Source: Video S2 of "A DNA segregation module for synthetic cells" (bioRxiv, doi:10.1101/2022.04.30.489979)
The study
The authors build cell-free condensates ("DNA droplets") from two populations of Y-shaped DNA motifs. Each population's sticky ends bind only their own kind; a six-arm DNA linker joins the two populations. The linker can be cut by an enzyme or by light. They study how the condensates behave after cutting, in open solution and in cell-sized compartments. No living cells are present.

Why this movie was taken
It is the confined case, with DNA condensates enclosed in surfactant-stabilised water-in-oil droplets; a companion movie shows the unconfined sample. The linker carries photocleavable groups, and the sample was illuminated with a UV lamp for 5 min to cut it. Filming is at 55 °C. Single panel: confocal fluorescence overlaid on brightfield. Round, dark-edged compartments are water-in-oil droplets. Green and blue are the two DNA populations, labelled with ATTO-488 and ATTO-647N (which dye is which colour is not stated); cyan is overlap of the two colours. Printed clock 0 to 46 min, 108 frames (about 26 s apart if evenly spaced). Scale bar 20 µm.

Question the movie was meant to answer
Inside closed compartments, how are the two DNA populations arranged relative to each other over time after light treatment, and does this arrangement change?

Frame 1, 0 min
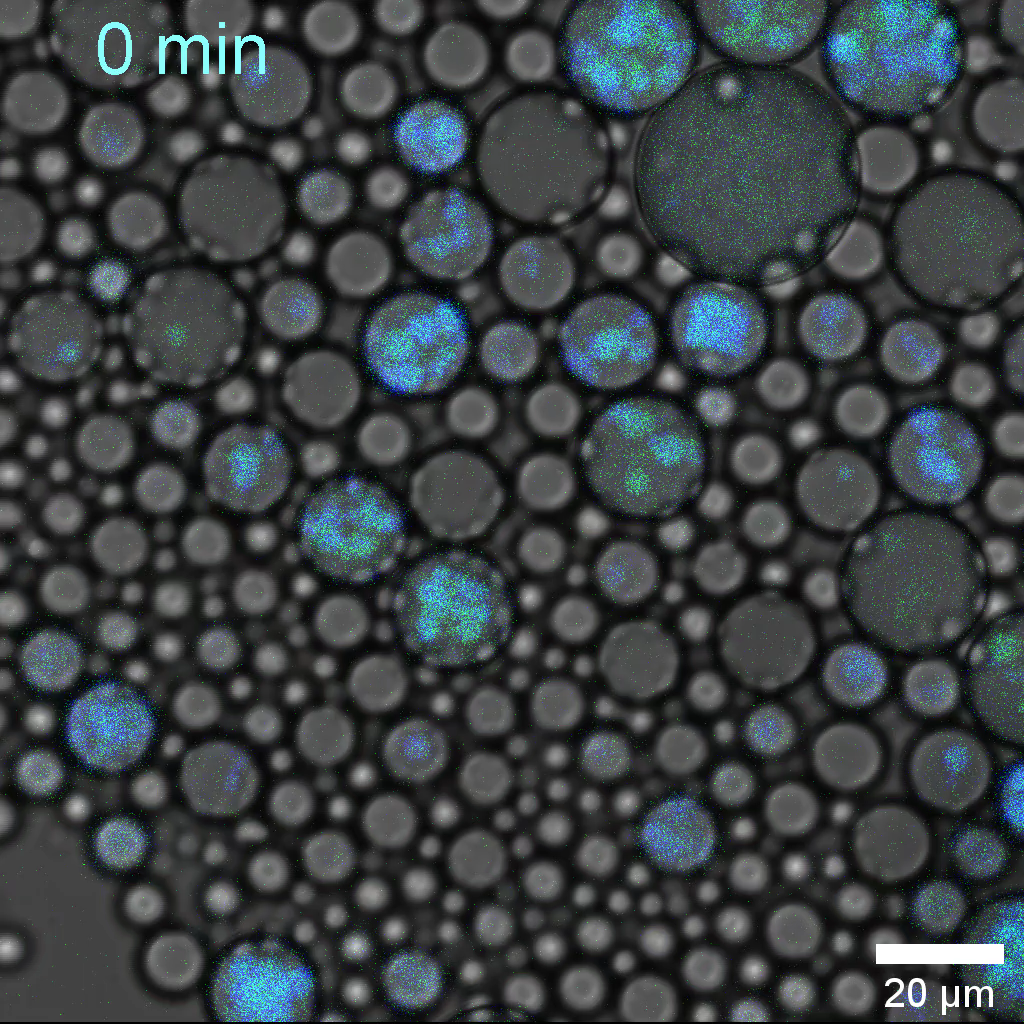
This is a cell-free system in which water-in-oil droplets stand in for cells and DNA condensates for their membraneless interiors. Y-shaped motifs pair through sticky ends with their own kind, forming a network whose bonds, in related DNA droplets, break and re-form fast enough at warm temperatures for the material to flow and fuse. Two such populations would normally ignore each other; the six-arm linker binds both and holds them in one mixed phase. Light cleaves the linker, so the experiment asks whether the populations then sort by their own sticky ends when the compartment wall limits how far DNA can move and which condensates can meet.

At clock 0 the two populations still largely share the same condensates, since their signals overlap across most of the DNA-rich regions, although some margins and patches are already dominated by one population. That unevenness could be early sorting after cleavage or incomplete mixing beforehand. The condensates are lobed and often split into several clumps per compartment, so surface tension has not yet rounded or merged them; probably they are a recently formed or still viscous network. DNA loading varies widely, and many compartments show almost no condensate in this optical plane, so each compartment starts with its own amount of DNA.

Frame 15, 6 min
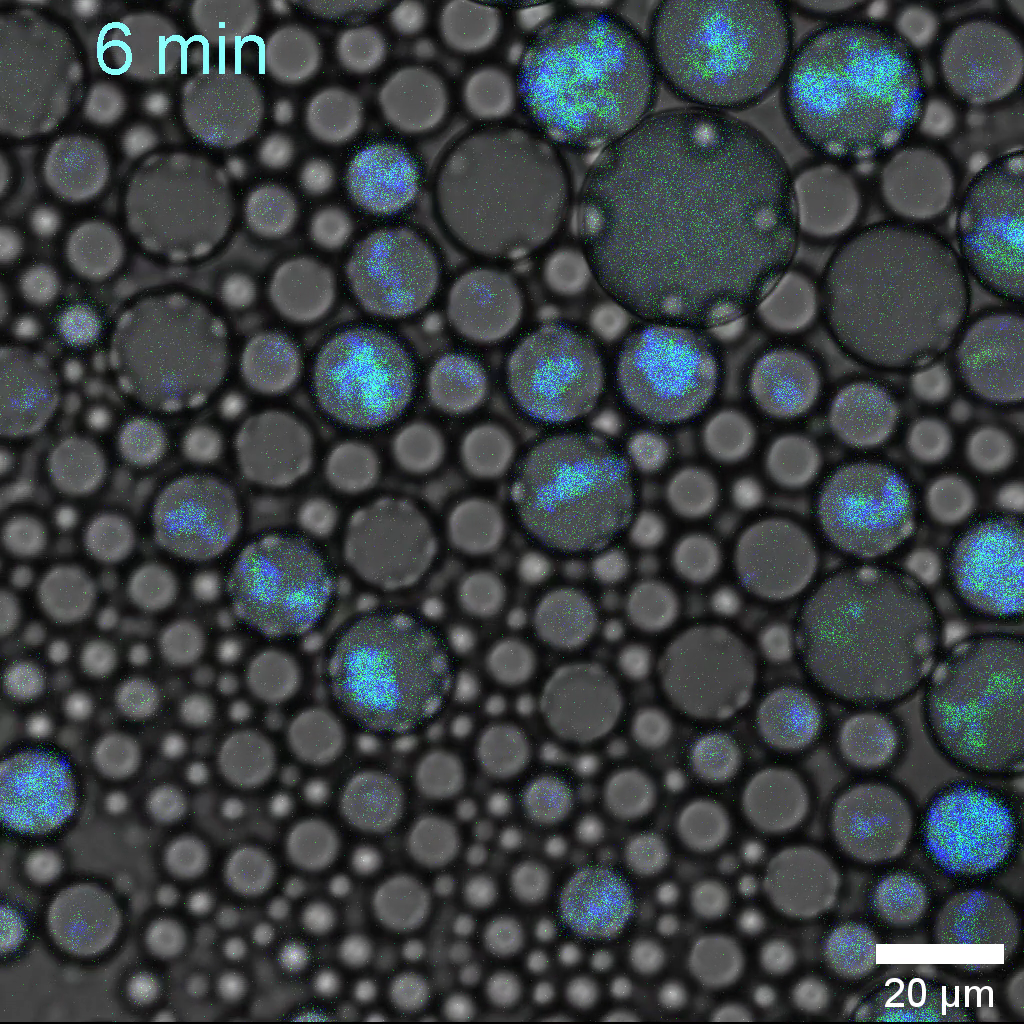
The condensates shift and reshape inside their compartments, but the two populations have not clearly sorted; their signals still overlap through most DNA-rich bodies, with only patches and margins dominated by one. Linker cleavage removes the cross-bridges, but separation also needs sticky ends to unbind and motifs to diffuse through a dense network, which probably takes longer than 6 min. Incomplete cleavage could also keep them mixed.

In one mid-sized compartment, three separate patches give way to a single elongated body that changes orientation and is still not round. Clumps may have joined, but tumbling of one branched network through the optical section would look similar. The persistent irregular outlines suggest slow relaxation.

The largest compartment, nearly empty at 0 and 6 min, showed a large branched condensate in between, so DNA passes in and out of the focal plane. The earlier inference about unequal DNA loading is therefore less secure, since one section can miss a condensate.

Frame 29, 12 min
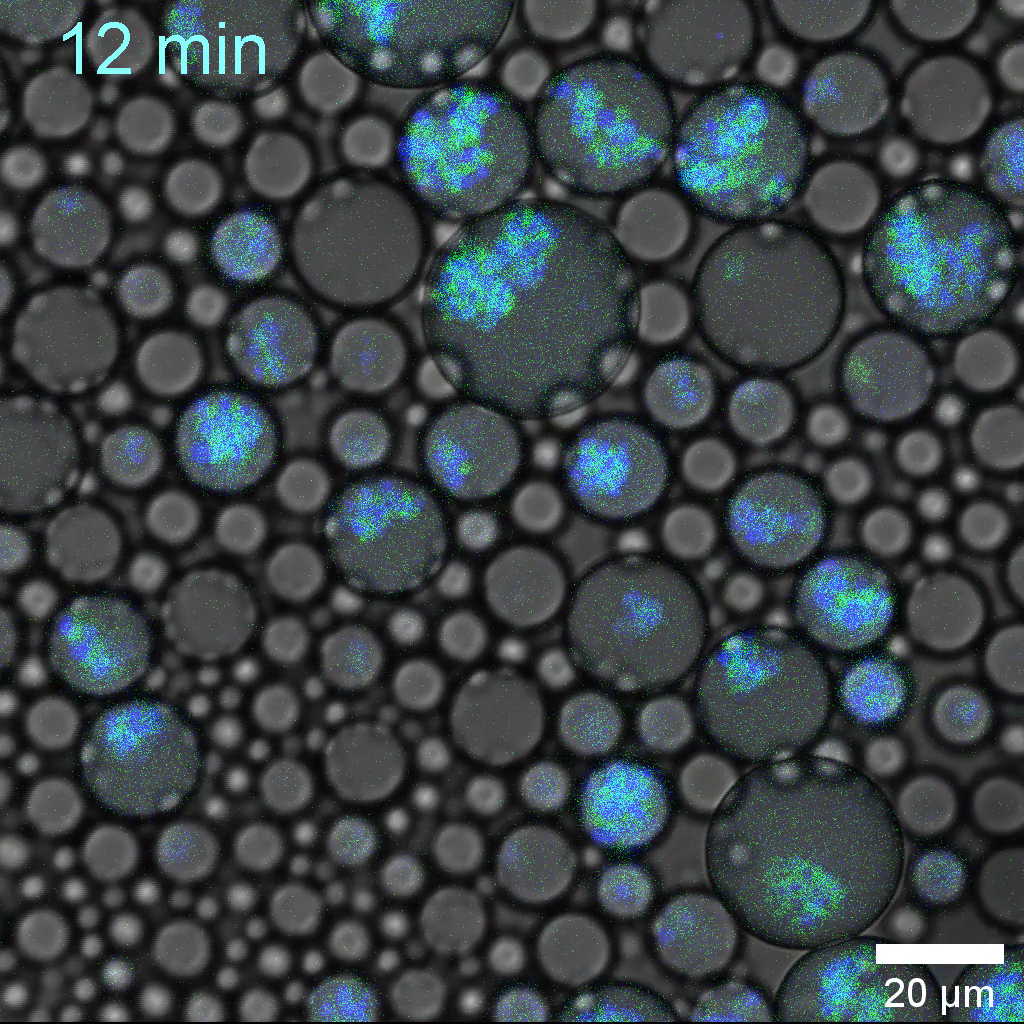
The two DNA populations still share much of each condensate at 12 min, but they have begun to sort. Across the field, the correlation between their signals inside DNA-rich regions falls from about 0.7 at 6 min to about 0.45 at 12 min, and patches and edges dominated by one population are more distinct. One DNA-rich compartment next to the largest one, in view since the start, changes the same way, so newcomers do not explain the drop; brightness stays steady, so dimming does not either. This fits motifs re-pairing with their own kind where linkers have been cut, forming domains a few micrometres wide before larger ones can merge.

Condensates keep turning and changing outline without becoming round. The largest compartment's lobed body nearly leaves the optical section around 9 min, then returns and now lies toward one side, so movement through the section remains the simplest explanation for its disappearances. Its persistent lobes suggest that the network relaxes slowly, perhaps because remaining linkers still bridge the populations.

The tracked compartments drift together without visibly fusing, so each still holds its own DNA and any sorting must use that enclosed pool.

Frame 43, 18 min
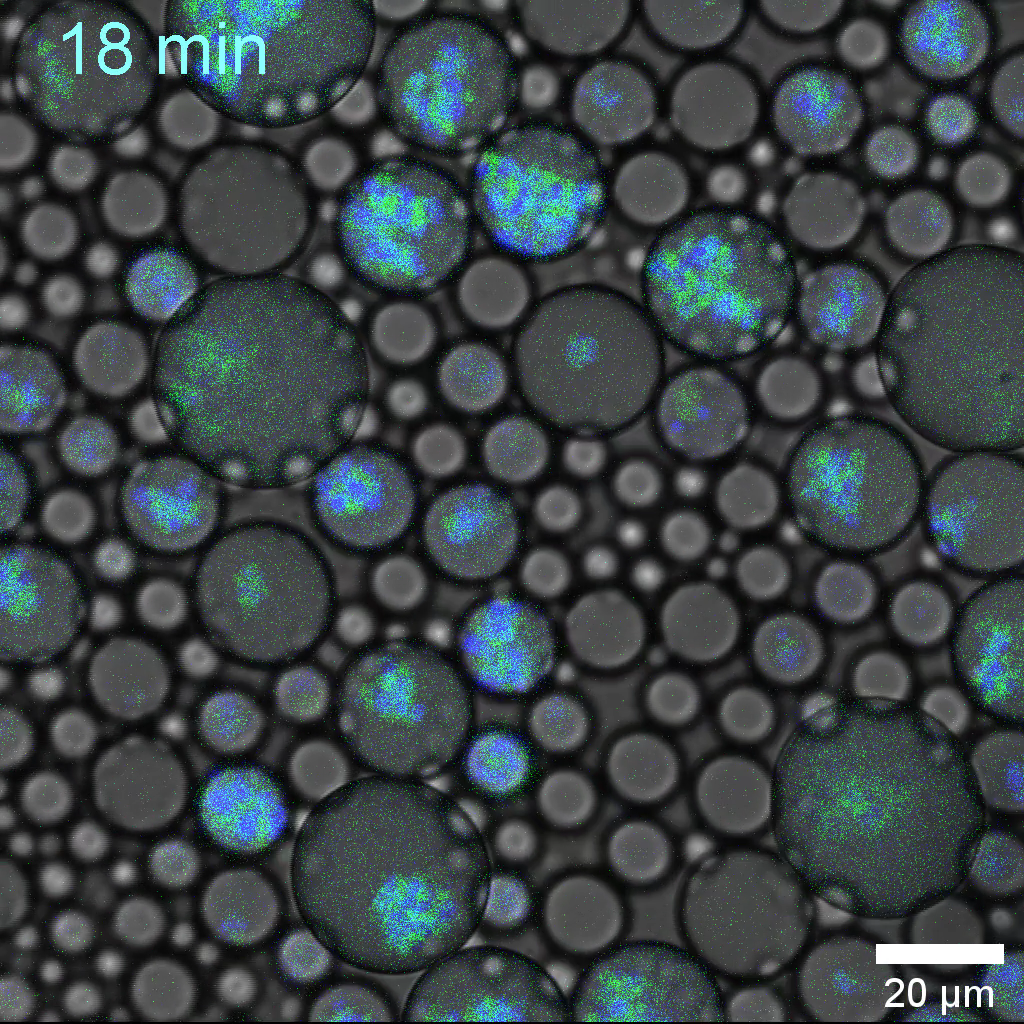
The two DNA populations are demixing inside shared condensates. In the three DNA-rich compartments clustered near the largest one, domains a few micrometres wide and dominated by one population interlock more distinctly at 18 min, and across the field the correlation between the two signals drops further, to about 0.3. Tumbling of patchy bodies could mimic this in one compartment, but not a fall shared by many. Probably, motifs freed from cut linkers re-pair with their own kind, so small domains grow by local exchange.

Separation is incomplete: unlike domains still touch in lobed clusters, and several smaller compartments retain broad overlap. Uncut linkers could hold neighbours together, or crowding in the closed volume could keep them in contact; blur through the section's depth could also add to the overlap.

The largest compartment's condensate thins around 13 min, returns as a bulky lobed body and fades again within minutes, too reversibly for dissolution, so its faintness at 18 min probably reflects movement out of focus.

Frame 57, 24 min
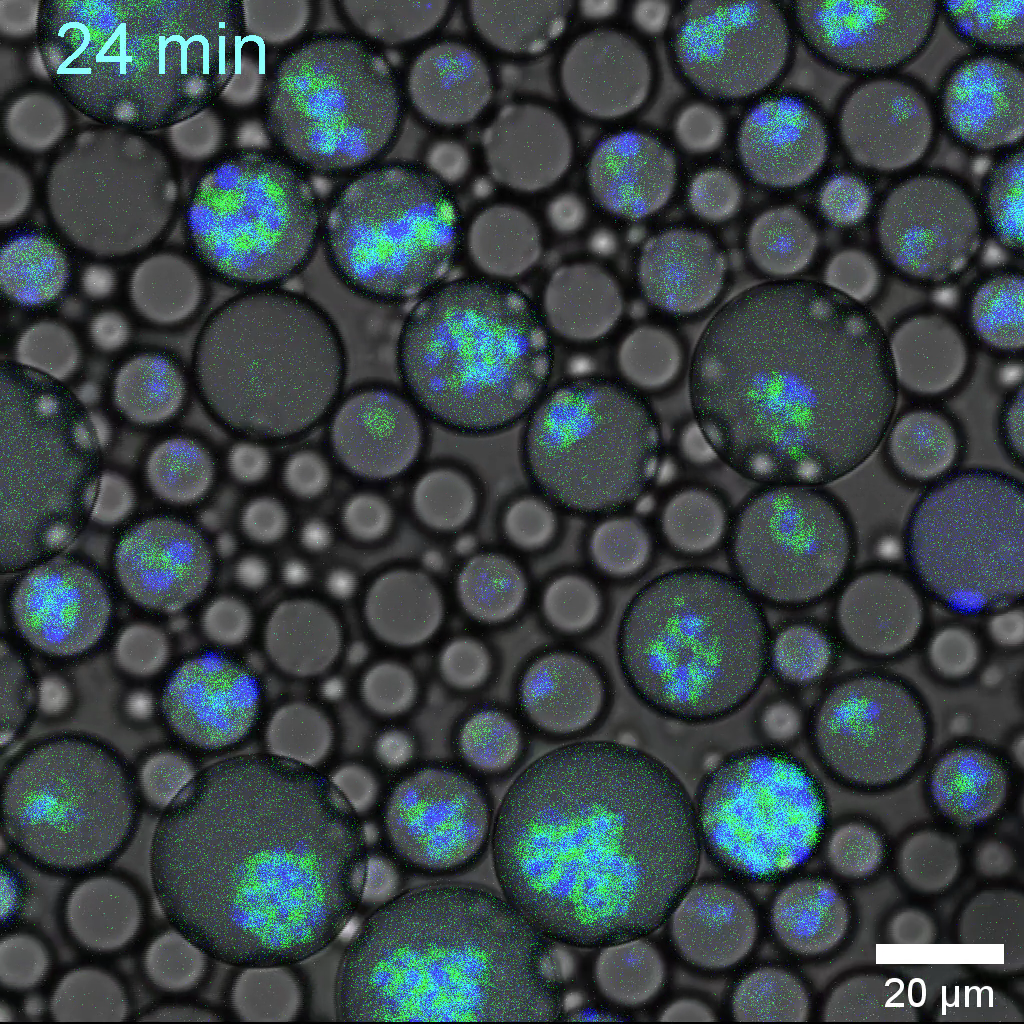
The two DNA populations continue to demix, but each condensate stays one patchwork of touching domains. In the three tracked compartments, domains a few micrometres wide are clearer than at 18 min. One now has several lobes of one population around the edge of a body dominated by the other. This suggests that like domains are slowly coarsening through sticky-end exchange and local fusion, although individual fusions cannot be followed. Unlike domains still touch, perhaps through residual linkers or crowding.

A nearly filled compartment that drifted into view holds a fine mosaic, while a sparser one has small alternating domains around a gap. DNA loading may therefore affect domain packing, but the histories of newcomers are unknown. Another newcomer shows diffuse signal from one population. Small patches of both populations sit at its wall around 23 min, and by 24 min a single patch of the diffuse population lies in the section. It probably holds an unequal mixture or strands that do not join the network.

Condensates repeatedly vanish and return in large compartments, again favouring movement through focus.

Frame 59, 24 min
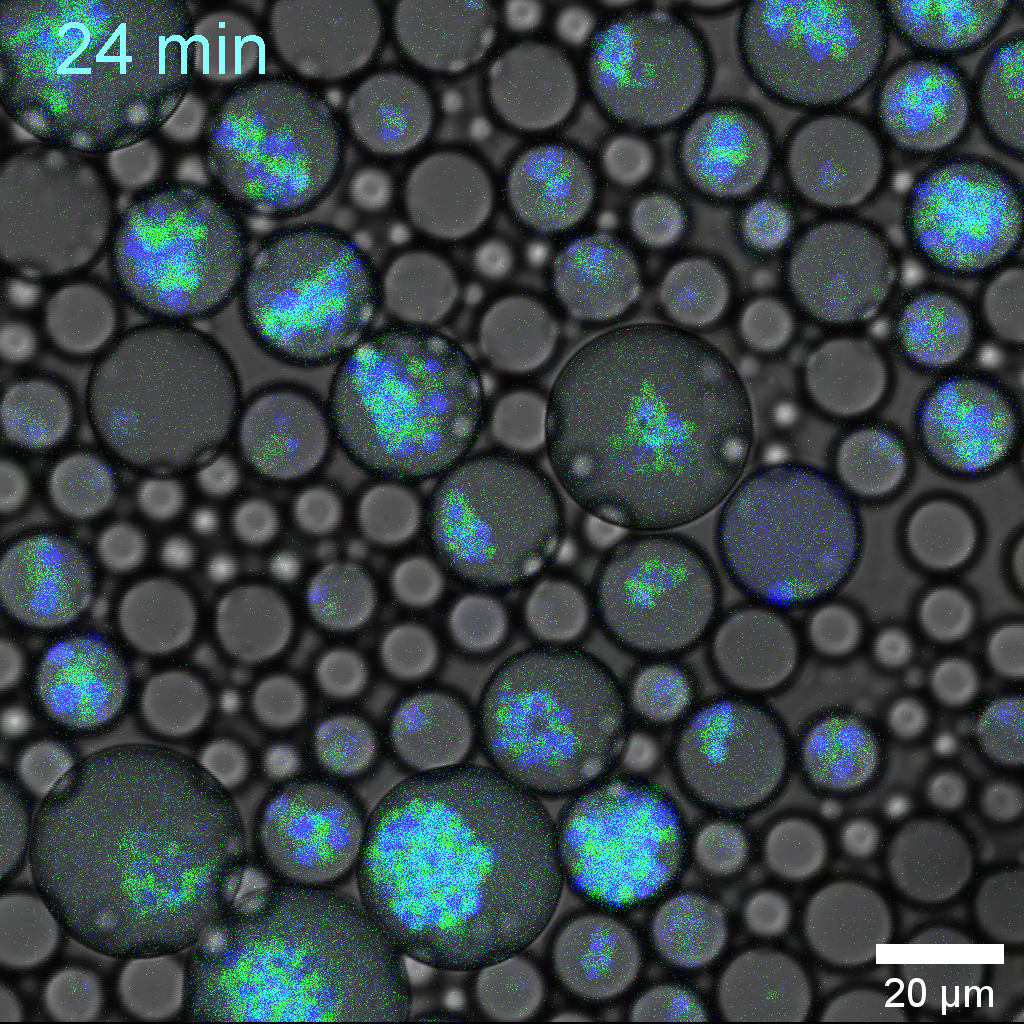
Less than a minute passes, and the two DNA populations show no clear further sorting. What does change is how each patchwork lies in the focal plane, so over this interval condensates probably tumble much faster than their domains coarsen. In the sparser compartment, the ring of alternating domains gives way to a bent, elongated body and then returns as a ring. Reversal this quick fits one clump turning through the section better than a network opening and closing, so its gap is weak evidence that DNA loading sets domain packing.

Unlike domains remain side by side through these changes, which suggests that they still adhere, perhaps through uncut linkers, although the small closed volume could also keep them together. The nearly filled compartment keeps its fine mosaic.

The compartment with diffuse signal again shows both populations side by side at its wall, at a different position in each frame. Its small bodies probably slide along the wall, turn with the compartment, or pass through the section in turn.

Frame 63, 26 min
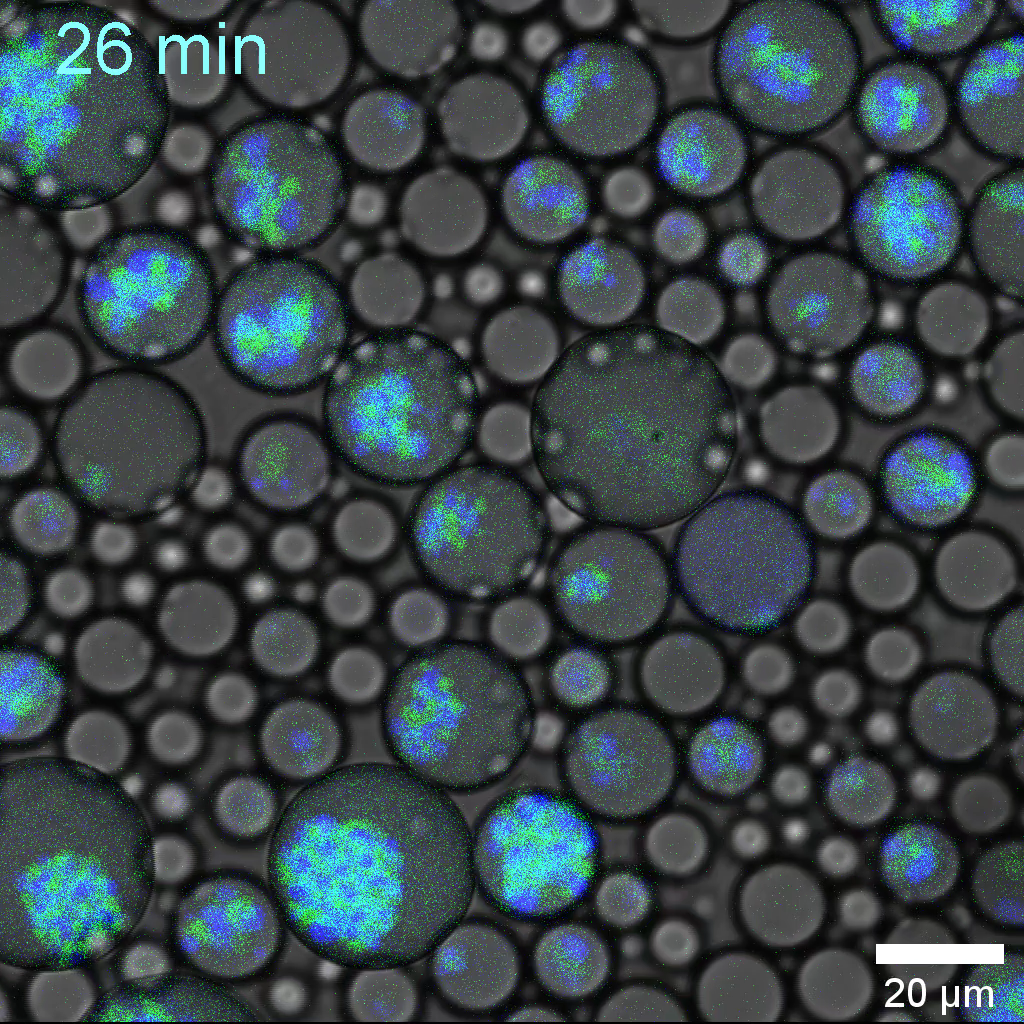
The two DNA populations hold their patchwork over these two minutes, with no clear growth or separation of domains. In the large compartment beside the nearly filled one, the condensate dims, then returns against the wall as a bumpy cluster of domains a few micrometres wide. A clump that keeps its texture through such movement behaves as one cohesive body, so unlike domains probably still adhere, through residual linkers or another weak attraction; crowding is less likely here because much of this compartment looks free of condensate.

Domains look similar in size in this bulky clump and in the sparser, bent one, suggesting that local exchange, rather than total DNA load, limits coarsening so far.

The compartment with diffuse signal shows at least three groups of bodies at its wall at once around 25 min: a patch of one population alone on one side, and on the other side two bodies of the diffuse population, one of them bordered by the second population. By 26 min only a faint mixed patch is left in the section. It therefore holds several small bodies, at least some of which look apart, although one section cannot exclude links above or below it.

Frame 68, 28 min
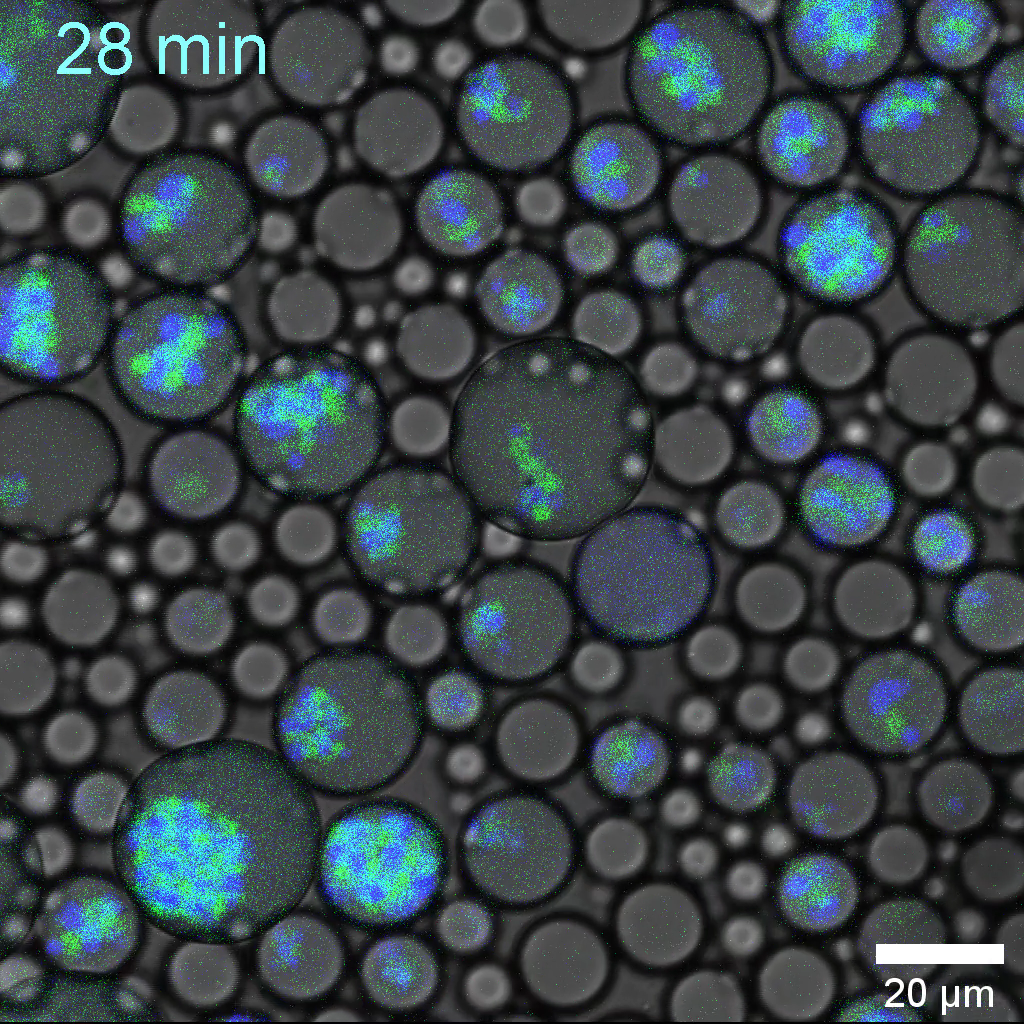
The two DNA populations keep their touching patchwork over these two minutes, too short a time to measure coarsening. The nearly filled compartment and its large neighbour retain mosaics of domains a few micrometres wide, while smaller clumps change outline from moment to moment, as tumbling bodies would.

The largest compartment of the opening minutes has drifted away, so the largest one now is a later arrival, the one touching the compartment with diffuse signal. Its faint condensate comes back into focus as a bulky body and then appears as a narrow, bent chain, mostly one population with the other near one end. Free liquid domains would tend to round up, so an open chain suggests weak contacts joining domains that fuse or relax slowly. A thin slice through a wider branched clump could look the same.

In the compartment with diffuse signal, patches dominated by either population appear at different places along the wall, sometimes side by side, then leave focus. This again suits several small bodies. The diffuse signal persists throughout, so part of that population probably remains outside the condensates.

